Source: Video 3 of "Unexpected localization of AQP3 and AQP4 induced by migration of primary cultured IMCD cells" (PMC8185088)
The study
The authors culture primary inner medullary collecting duct (IMCD) cells from female Wistar rats, scratch the cell layer, and ask how medium osmolality affects migration and where the water channels AQP2, AQP3 and AQP4 are found.

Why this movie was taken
It is one of four wound healing movies. Cells were grown for at least 5 days at 300 or 600 mosmol/kg, scratched with a 20 µL pipette tip on collagen IV, then filmed in serum-free medium at the same or the opposite osmolality. The file does not say which of the four conditions it shows; if the movies follow the order in the text, it is the switch from 300 to 600 mosmol/kg, but this is unsure. Unlabelled cells in transmitted light, no fluorescent marker; single panel, scratch running horizontally. One image every 5 min for 15 h (181 frames). The white scale bar carries no value; the bar in the matching figure is 150 µm.

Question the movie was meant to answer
Do the cells at the two wound borders move after scratching, in what manner, and how far in 15 h?

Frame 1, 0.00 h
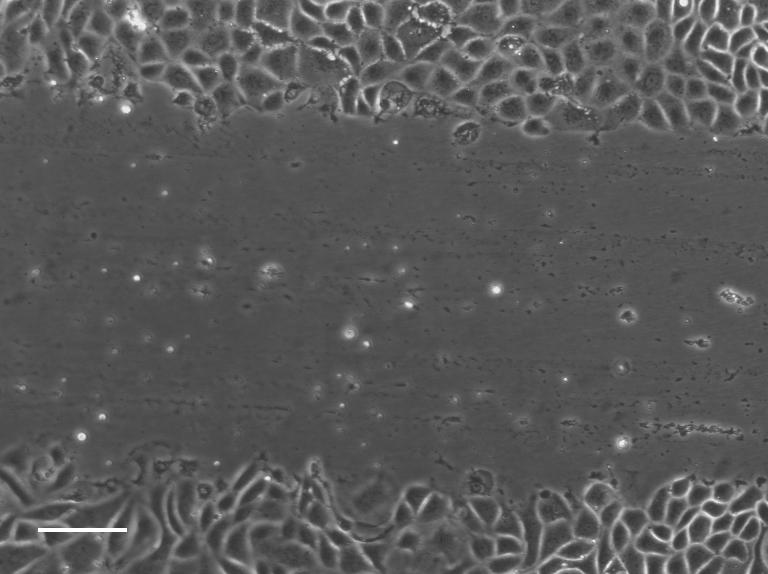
These are primary rat inner medullary collecting duct cells, an epithelium that in the kidney lines the last stretch of the tubule and reabsorbs water: vasopressin sends AQP2 to the apical membrane, while AQP3 and AQP4 let water leave basolaterally. The cells live in a strongly hyperosmotic medulla, which is why osmolality is the variable here. Scratching removes neighbours along a line. In other epithelia, this loss of contact makes border cells polarise, extend Rac- and actin-driven lamellipodia onto the matrix and pull followers along through cadherin junctions. The experiment asks whether these cells do so, and aquaporins might help by letting water into the protruding edge.

For now the two sheets have been cut but have barely responded. Behind each border the cells remain packed in a cobblestone, with phase-bright boundaries suggesting close apposition; some in the lower sheet are elongated or bent, perhaps by the tip's drag or because the culture is mixed. The border cells show no broad lamellipodia, and rounded, granular cells and ragged remnants along the edge are probably damaged. The collagen between holds only debris and scrape tracks, about 600 µm across if the bar is 150 µm, so any closure must come from the borders.

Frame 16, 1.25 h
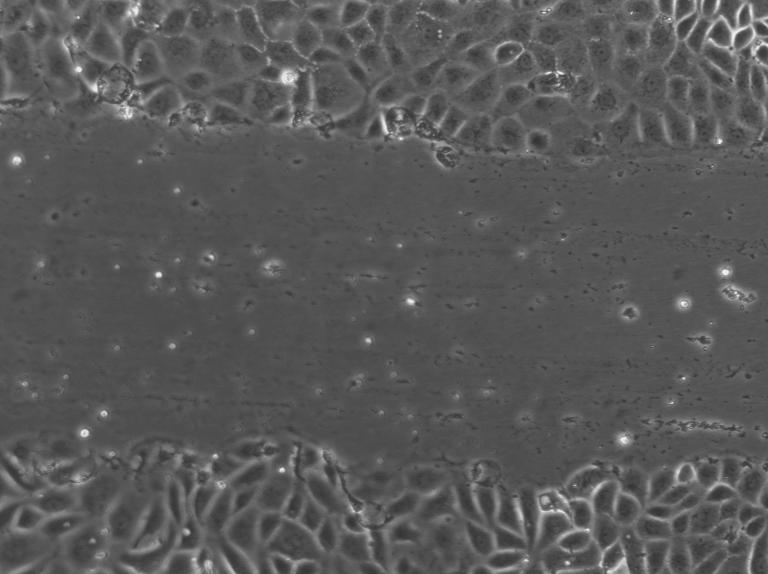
Both sheets have begun to close the wound, advancing as continuous fronts. Measured against fixed scrape marks, the upper border has moved roughly 30-40 µm if the bar is 150 µm, and the lower border a similar distance in places but less on its left. Progress looks gradual, without a long lag. Border cells remain joined to their neighbours, and damaged granular cells are carried forward with the upper front, so this looks collective rather than scattered migration.

Spreading of existing cells accounts for much of this early gain. Upper cells near the border have moved about 30 µm toward the gap, while those some 125 µm behind have hardly moved, so the strip between is stretched by about a quarter. Rac-driven lamellipodia could supply the pull, though such thin edges are barely resolved here. The phase-bright boundaries, however, dim early across the whole visible upper sheet, even where cells have not yet moved, and less in the lower one. Cells there may lose height through released tension or an osmotic volume change; neither would by itself explain directed advance into the gap.

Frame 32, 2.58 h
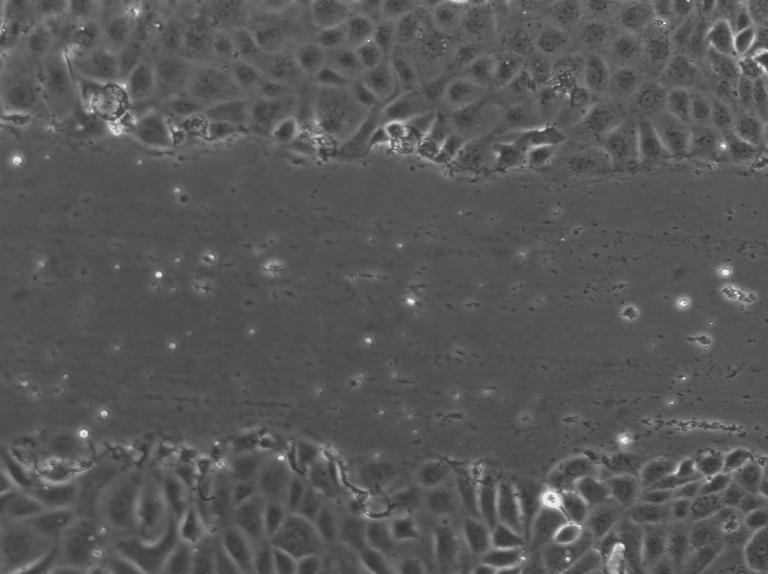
Both sheets continue to advance as cohesive fronts, but the upper one now leads. It gains roughly 30 µm (assuming a 150 µm bar) without an obvious jump, while the lower border moves less, and least where a strip of granular, probably dead remnants lines its edge or where it is notched. Those remnants may block contact with the collagen, though the sheets could also differ in density or damage.

The upper sheet is stretching more than it is streaming. Cells near its border have moved about 50-60 µm since the start, those some 125 µm behind only about 10 µm, so the strip between is now roughly 40% longer. Boundaries are dimmer in both sheets, and the phase-bright cluster far from the wound has shrunk, as expected of cells that flatten and spread. A smooth, thin-edged margin pushes out between granular bodies along the upper border, consistent with lamellipodia. However, a few border cells become narrow and phase-bright, suggesting local contraction or squeezing. No border cell breaks away.

In the lower sheet, one cell rounds up yet keeps a thin tether to its neighbour; it could be dying or entering mitosis, but no division follows here.

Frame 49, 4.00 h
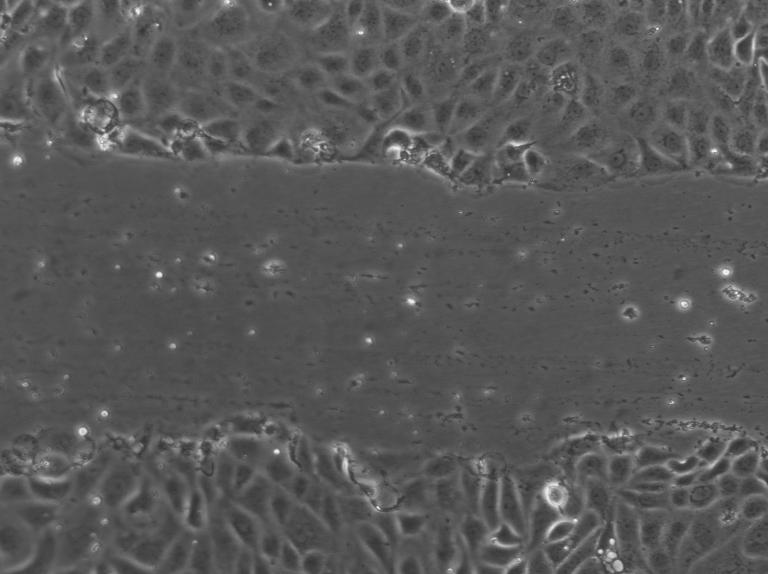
The upper sheet is straightening its front as it advances. Stretches that lagged between granular bodies gain about 25-40 µm (if the bar is 150 µm), while some parts already ahead barely move, so the border becomes a smooth, nearly continuous contour. Coordination through cell junctions could do this. The taut, phase-bright rim on the left and centre might also mark a contractile actomyosin cable across several cells, as in other epithelia, but it could simply be a thickened or curled margin. Granular bodies ride forward with the sheet, and nobody breaks away.

The lower sheet is now moving unevenly. Its right-hand cells extend thin margins and reach the debris track, gaining roughly 30 µm, whereas the left, behind its strip of remnants, gains less, which fits local obstruction without proving it.

In the lower sheet, the rounded cell becomes dimmer and larger without dividing, which weakens the mitosis reading. Below it, a phase-bright body breaks into vesicle-like blebs, probably a dying cell.

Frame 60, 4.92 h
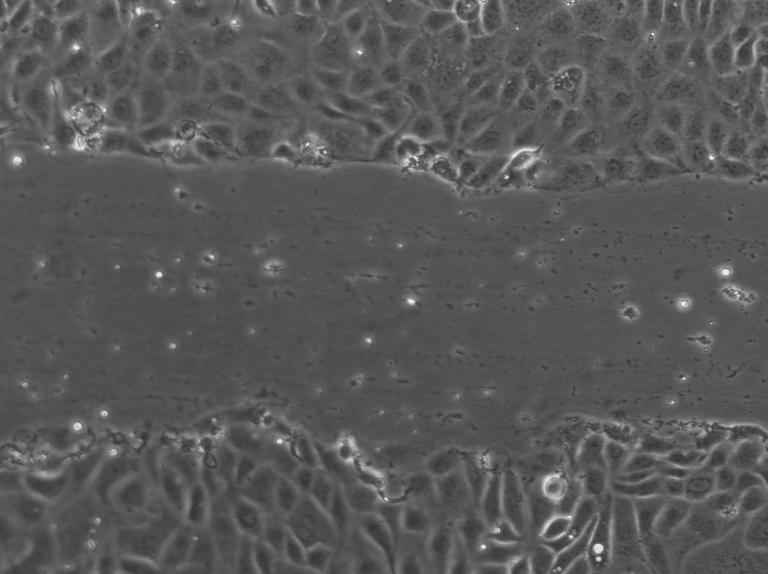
The lead has switched: the upper sheet nearly stalls while the lower one keeps advancing. Most of the upper front gains under about 10 µm (if the bar is 150 µm), although cells behind it still creep toward the gap. Its smooth margin now holds position, so if the rim is an actomyosin cable, its tension may be restraining protrusion, but slower spreading or weak traction on scraped collagen could do the same.

The lower sheet gains roughly 15-20 µm in places, and its left-hand remnant strip rides forward with the cells. This weakens my earlier obstruction reading: the strip is attached to the sheet rather than a fixed barrier. On the right, the front remains close to the debris track.

One upper border cell narrows progressively into a phase-bright spindle, suggesting contraction or squeezing by neighbours, perhaps before extrusion. In the lower sheet, the rounded cell still does not divide, and the blebbing body consolidates into fewer bright spheres, consistent with death.

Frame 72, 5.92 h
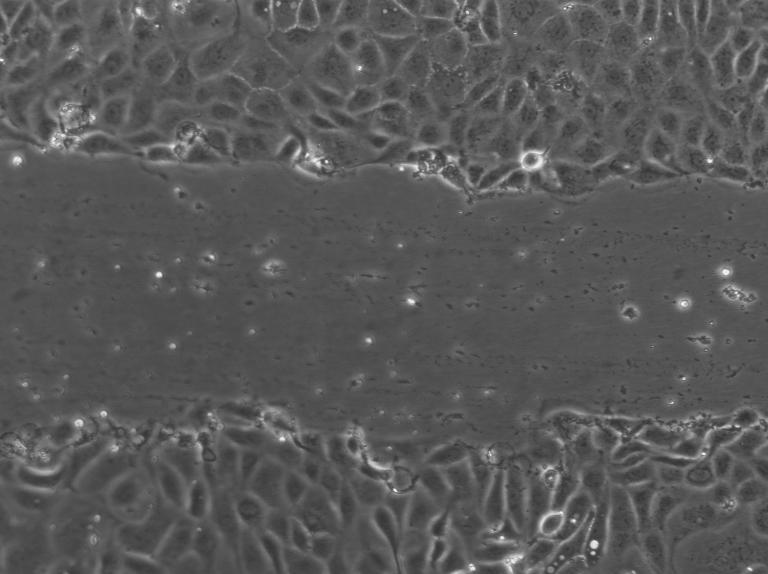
The lower sheet still supplies most of the closure. Its right-hand cells push a thin margin past the debris track, and its left and central stretches creep forward with their remnants, roughly 10-15 µm in places (if the bar is 150 µm). The upper front makes almost no net progress: one stretch bulges slightly while others hold or draw back, so its contour becomes mildly scalloped. This argues against a uniformly taut actomyosin cable and suggests that protrusion and contraction are locally balanced.

Behind that front, thin, sharp bright lines appear between several cells, perhaps junctions under altered tension or overlapping cell edges; a change in cell height could look similar.

The spindle cell at the upper border shortens into a bright sphere, its neighbours converging around it. Extrusion remains possible, but so does mitotic rounding; no division is visible yet. In the lower sheet, the earlier rounded cell shrinks and dims without dividing, making mitosis unlikely; whether it is respreading or dying is unclear.

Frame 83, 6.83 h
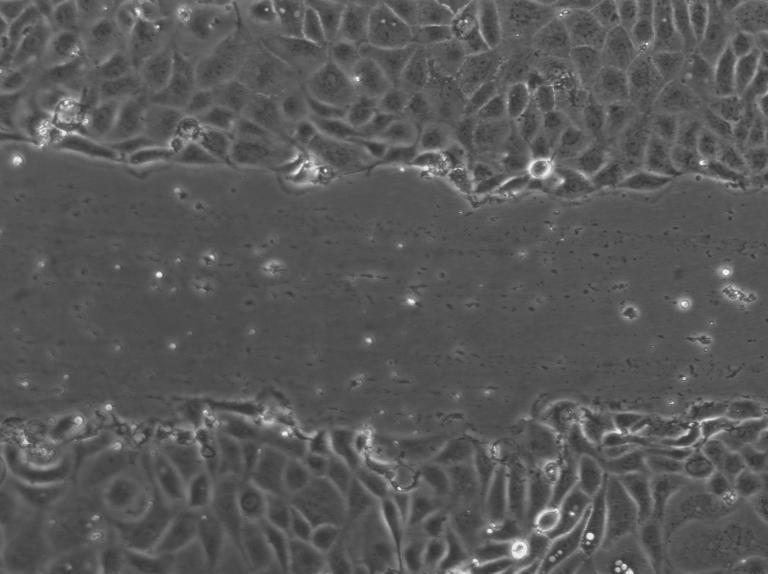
The lower sheet still does most of the closing. Its right-hand front gains roughly 15-25 µm (if the bar is 150 µm), with a rounded lobe pushing ahead, and the remnant-lined left side creeps forward in places. The upper front makes little net progress, but it is not passive: thin margins extend locally beyond the bright rim on the left, beside the granular body in the centre and on the right. These are probably lamellipodia that do not yet pull their cell bodies forward.

Just behind the upper front, several cells change neighbours' spacing and lengthen nearly parallel to the wound. This would fit tension carried along the margin or crowding from behind.

Deep in the lower sheet, a cell dies and is pushed out of the layer. Where several neighbours converge, it breaks into bright granules and blebs at about 6.0-6.1 h, then compacts into one smooth bright sphere by 6.4 h, with no visible hole. Fragmenting before rounding fits apoptotic extrusion rather than mitosis.

The sphere at the upper border stays round for the whole interval, keeps thin tethers and drifts toward the gap with its neighbours. It is neither shed nor divided, so mitotic arrest, slow mitosis and early extrusion all remain possible.

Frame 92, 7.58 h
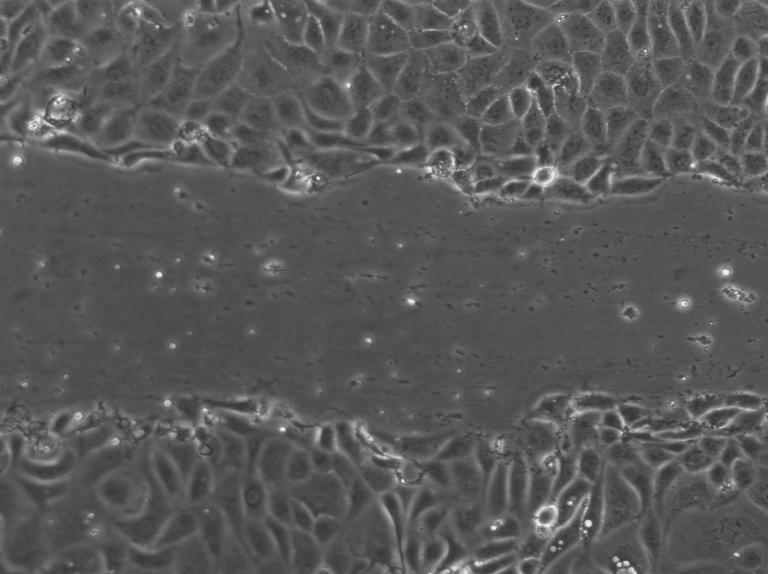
The lower sheet keeps advancing, mainly on its right, where the cells gain roughly 10-15 µm (if the bar is 150 µm). The front lobe pushes out a thin margin, then border cells fill in behind it with sharper outlines. Just behind, several cell boundaries draw toward a common point, like a multicellular rosette, so neighbours are rearranging as the sheet moves, perhaps through junctional actomyosin contraction.

The upper front gains little overall. Some margins that reached ahead of it on the left are no longer distinct, suggesting failed protrusions, whereas farther right a border cell broadens into the space its thin margin had covered.

The upper border sphere keeps its size, about 30 µm across its rim, while neighbours' edges radiate from it. It has stayed undivided for more than an hour and a half, which makes a normal mitosis unlikely; arrest or slow extrusion remain possible.

Deep in the lower sheet, the expelled sphere comes loose. At 7.33 h it sits against a neighbouring rounded cell; by 7.42 h its bright rim has collapsed into a pale granular remnant, which is still there at 7.58 h. Losing brightness while the body remains suggests that its membrane has ruptured, as in late cell death.

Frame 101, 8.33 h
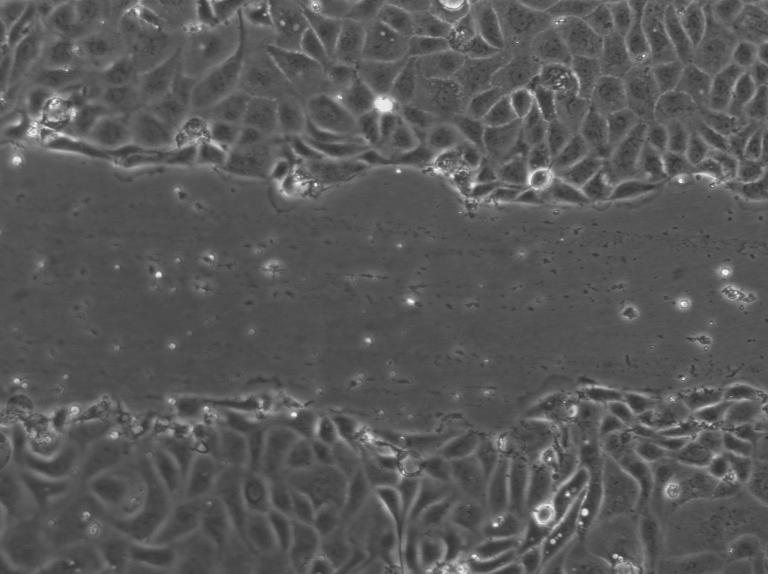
The upper sheet is expelling a cell from its interior, a few rows behind the wound. Its neighbours keep an ordinary mosaic until about 7.8 h, then by 8.0 h stretch into wedges converging on one point. The centre turns granular by 8.17 h, and at 8.33 h a compact, intensely bright body sits there with no visible hole around it. The sequence resembles the lower-sheet cell lost near 6 h and fits apoptotic extrusion: in MDCK sheets, neighbours push lamellipodia under the dying cell and then squeeze it out with a partial actomyosin ring, keeping the layer sealed (PMC7810754).

The upper border sphere is still neither shed nor divided, and hardly changes in size.

The lower sheet still leads closure. Its right-hand lobe and remnant-lined left push thin margins ahead, roughly 10-20 µm in places (if the bar is 150 µm). The upper front mostly holds, although a thin rounded margin, probably a lamellipodium, spreads beside its central granular body.

A round body appears over the lower sheet, shifts, then stays put, probably a loose cell settling.

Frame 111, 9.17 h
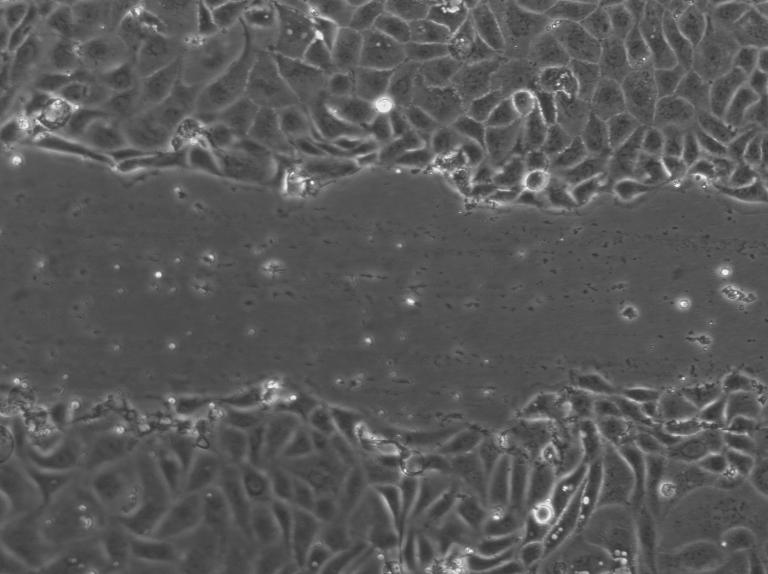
Protrusions now come and go out of step, and closure slows: the gap narrows by only about 10 µm (if the bar is 150 µm). At the upper front, the thin margin beside the central granular body shrinks from 8.5 h and is gone by about 8.9 h without the cells filling that ground, so this probable lamellipodium failed. While it fails, another thin margin at the left tip grows until about 8.8 h, then shrinks. On the lower right, a thin margin withdraws and its cell becomes brighter and more compact, while cells farther along fill in and gain perhaps 10-20 µm. Neighbouring stretches behaving differently argue for local cycles of protrusion and actomyosin contraction, not one signal to the whole wound.

Around the interior body in the upper sheet, the wedge-shaped neighbours only begin to relax, with no gap, supporting extrusion with the layer resealed. Farther back, cells converge on a new bright point by 9.0 h, perhaps a second upper extrusion. Another upper cell rounds into a ring, fate unclear; the border sphere remains undivided.

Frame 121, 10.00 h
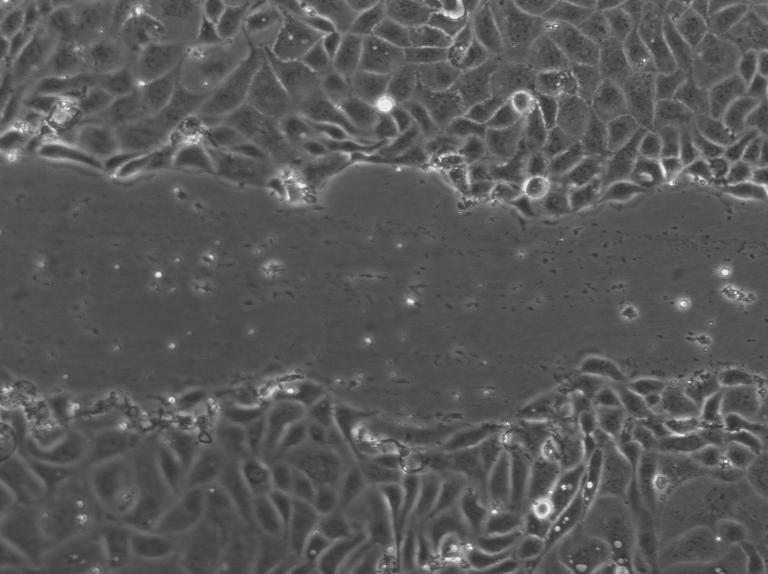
Protrusion resumes, mainly in the lower sheet, while the upper front changes little. On the right of the lower border, a cell rounds forward as a smooth dome by 9.8 h, gaining perhaps 20-30 µm (if the bar is 150 µm). The remnant-bearing stretch left of centre also creeps ahead, so the earlier withdrawal there was temporary.

At the left upper border, a small thin margin persists to about 9.4 h, then retracts, leaving slender cells with brighter, thicker outlines. Between the two granular bodies, the edge sharpens into a smooth concave arch. Such arcs form where a contractile sheet pulls back between two more advanced points. A cable along the rim alone would tend to pull the arch forward, and in MDCK gaps such recessed stretches close fastest (PMC4510701), so tension from behind, poor grip on the collagen or weak cells are likelier reasons for the lag. Beside it, the front near the border sphere edges forward, so cells a few diameters apart behave differently.

The suspected second extrusion loses support: its bright point fades and neighbours relax without leaving an obvious body. The first expelled body stays in place over an intact mosaic, and both rings remain undivided.

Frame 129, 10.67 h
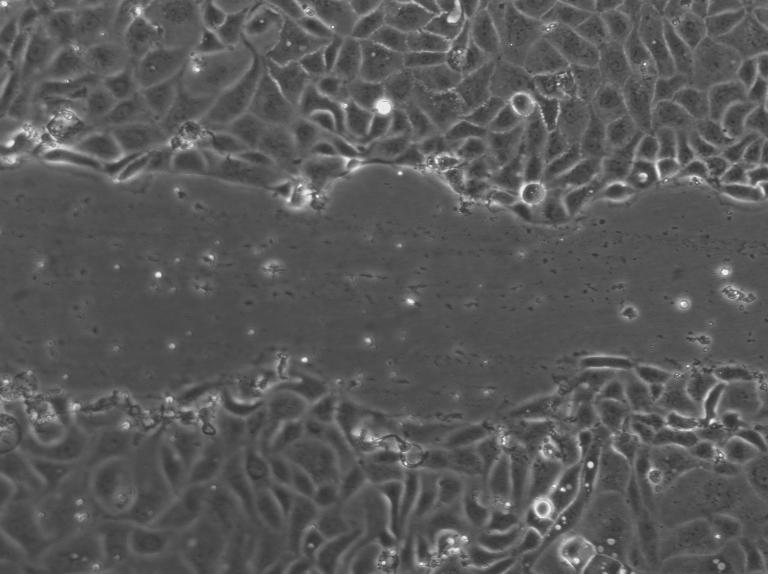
The lower front reshapes without losing ground. Its right-hand dome flattens by about 10.3 h into a narrow, bright-edged cell lying along the wound. Its outer edge holds the newly won position while the cell lengthens sideways, from roughly 70 to 85 µm (if the bar is 150 µm), and draws its rear edge forward. Actomyosin tension along the margin could stretch it, although active reorientation would look similar. Neighbouring lower-right cells gain another 10-25 µm, so the earlier thrust is being consolidated.

Left of centre, the remnant strip buckles and lifts between 10.42 and 10.58 h, shedding a bright particle into the gap. The living edge beneath stays continuous, so the strip's upward shift is not cell advance.

The upper sheet keeps its concave arch, and a thin margin at its left tip shows around 10.3-10.4 h, then withdraws. Only the cells beside the border sphere creep forward, by about 10-20 µm. That sphere starts to swell, from about 32 to 38 µm across its rim, undivided, as if water were entering; the interior ring is also undivided.

Deep in the lower sheet, vesicle-bearing cells become bright-outlined by 10.58 h, probably rounding or losing adhesion; their fate is unclear.

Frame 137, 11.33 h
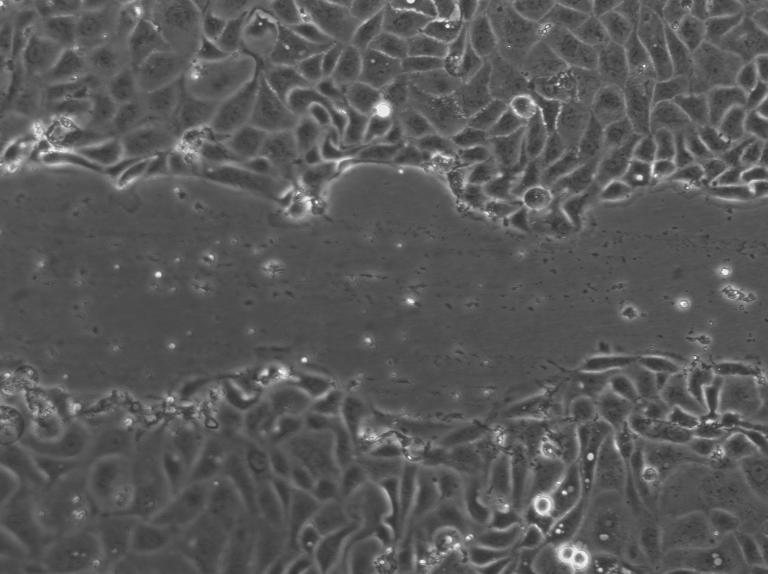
The lower sheet is now adding cells as well as moving them. Deep inside it, one of the bright-outlined cells rounds into a single ring by 11.0-11.1 h, then becomes two touching spheres of similar size by 11.25 h. Rounding and then splitting within minutes fits mitosis and cytokinesis. Two neighbours rounding together, or a dying cell fragmenting, are less likely. So far from the gap, this division does little for closure yet.

The upper sheet's bay deepens mainly because its flanks edge forward, especially beside the border sphere, while the arch itself barely moves; pull from the sheet behind or poorly motile cells would both fit. The sphere fades and stays undivided, remaining larger than at 10 h; a bigger, dimmer body suggests that its contents are being diluted by water. At the left tip a faint thin margin reappears, probably another lamellipodium.

On the lower right, border cells form a bright-edged chain along the wound, with little net advance. The remnant strip repeatedly flips up and down, confirming that its movement is passive.

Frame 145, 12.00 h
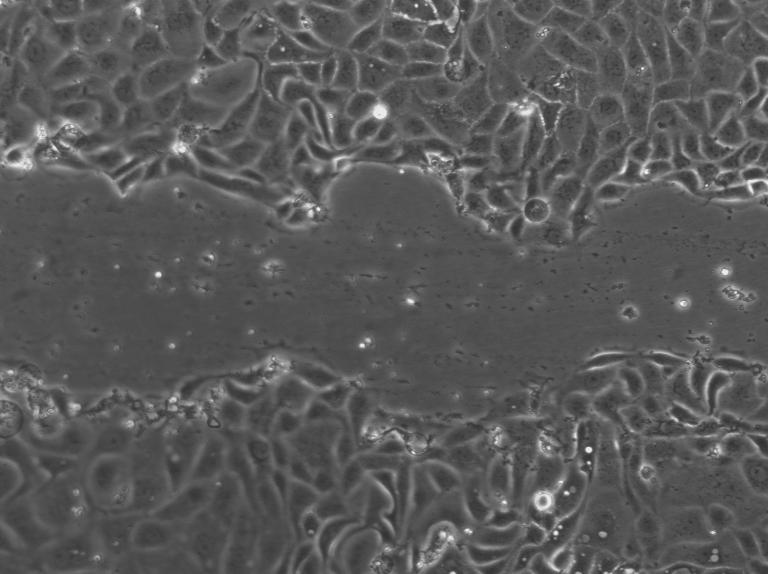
The upper sheet loses another interior cell. The ring a few rows behind the border sphere, which had stayed round for over two hours, collapses between 11.42 and 11.58 h. By 11.92 h a bright granular body marks the spot, with neighbours stretched toward it and no obvious hole. This repeats the earlier expulsion, so death and actomyosin-driven extrusion are likely, though the ring could instead have been a fluid-filled blister that burst.

In the lower sheet, the paired spheres flatten one after the other: one loses its bright ring by about 11.6 h, the other by 11.75 h, leaving two outlines side by side. Daughter cells respreading into the layer would look like this, which supports mitosis.

The cells around the still undivided border sphere now lead the upper front, gaining roughly 20 µm (if the bar is 150 µm) and carrying it along. The sphere itself swells further, to about 44 µm across its rim, far beyond its size at 10 h. The arch holds, so the bay deepens. At the left tip, slender cells form a point, while the lower front gains little.

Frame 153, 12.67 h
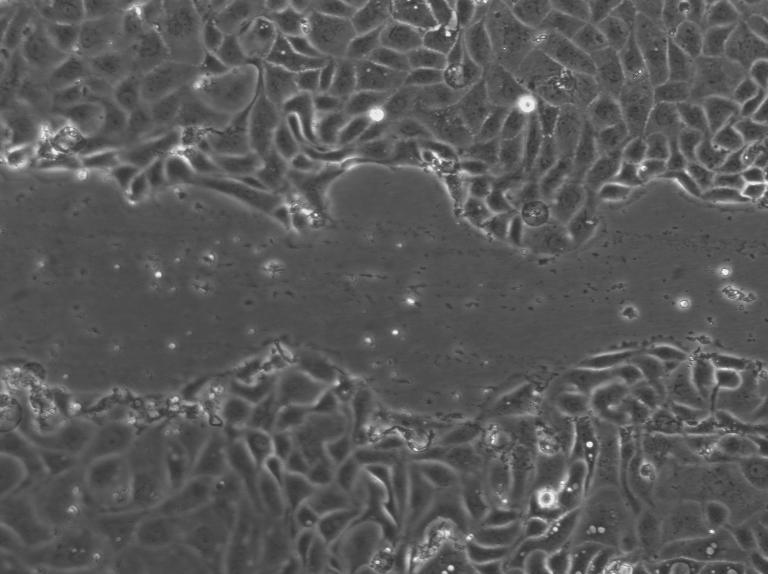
The upper sheet finishes expelling the interior cell. Its granular remains contract by 12.33 h into a compact sphere that stays bright and round, and the neighbours' brightly outlined, stretched boundaries relax with no gap. A burst blister would hardly leave such a body, so extrusion with the barrier resealed is now the better reading.

The border sphere changes too: between 12.25 and 12.33 h it loses its bright rim and becomes dark and mottled, still round and undivided. By 12.67 h it spans about 50 µm (if the bar is 150 µm), roughly three to four times its volume at 10 h if it is a true sphere. This rules out a normal mitosis. A dying cell whose membrane fails and lets water in, or a large fluid vacuole, would fit. The cells around it nevertheless push a thin, smooth margin forward, gaining roughly 10-20 µm. The arch between the granular bodies holds, so the bay deepens again.

At the far left of the upper front, a rounded cell releases a small bright body at 12.25 h, which slides about 75 µm along the margin; the cell's bright ring then fades by 12.7 h. This could be a dying cell's fragment or a cell respreading.

In the lower sheet, cells beside the right-hand lobe extend into the adjoining notch.

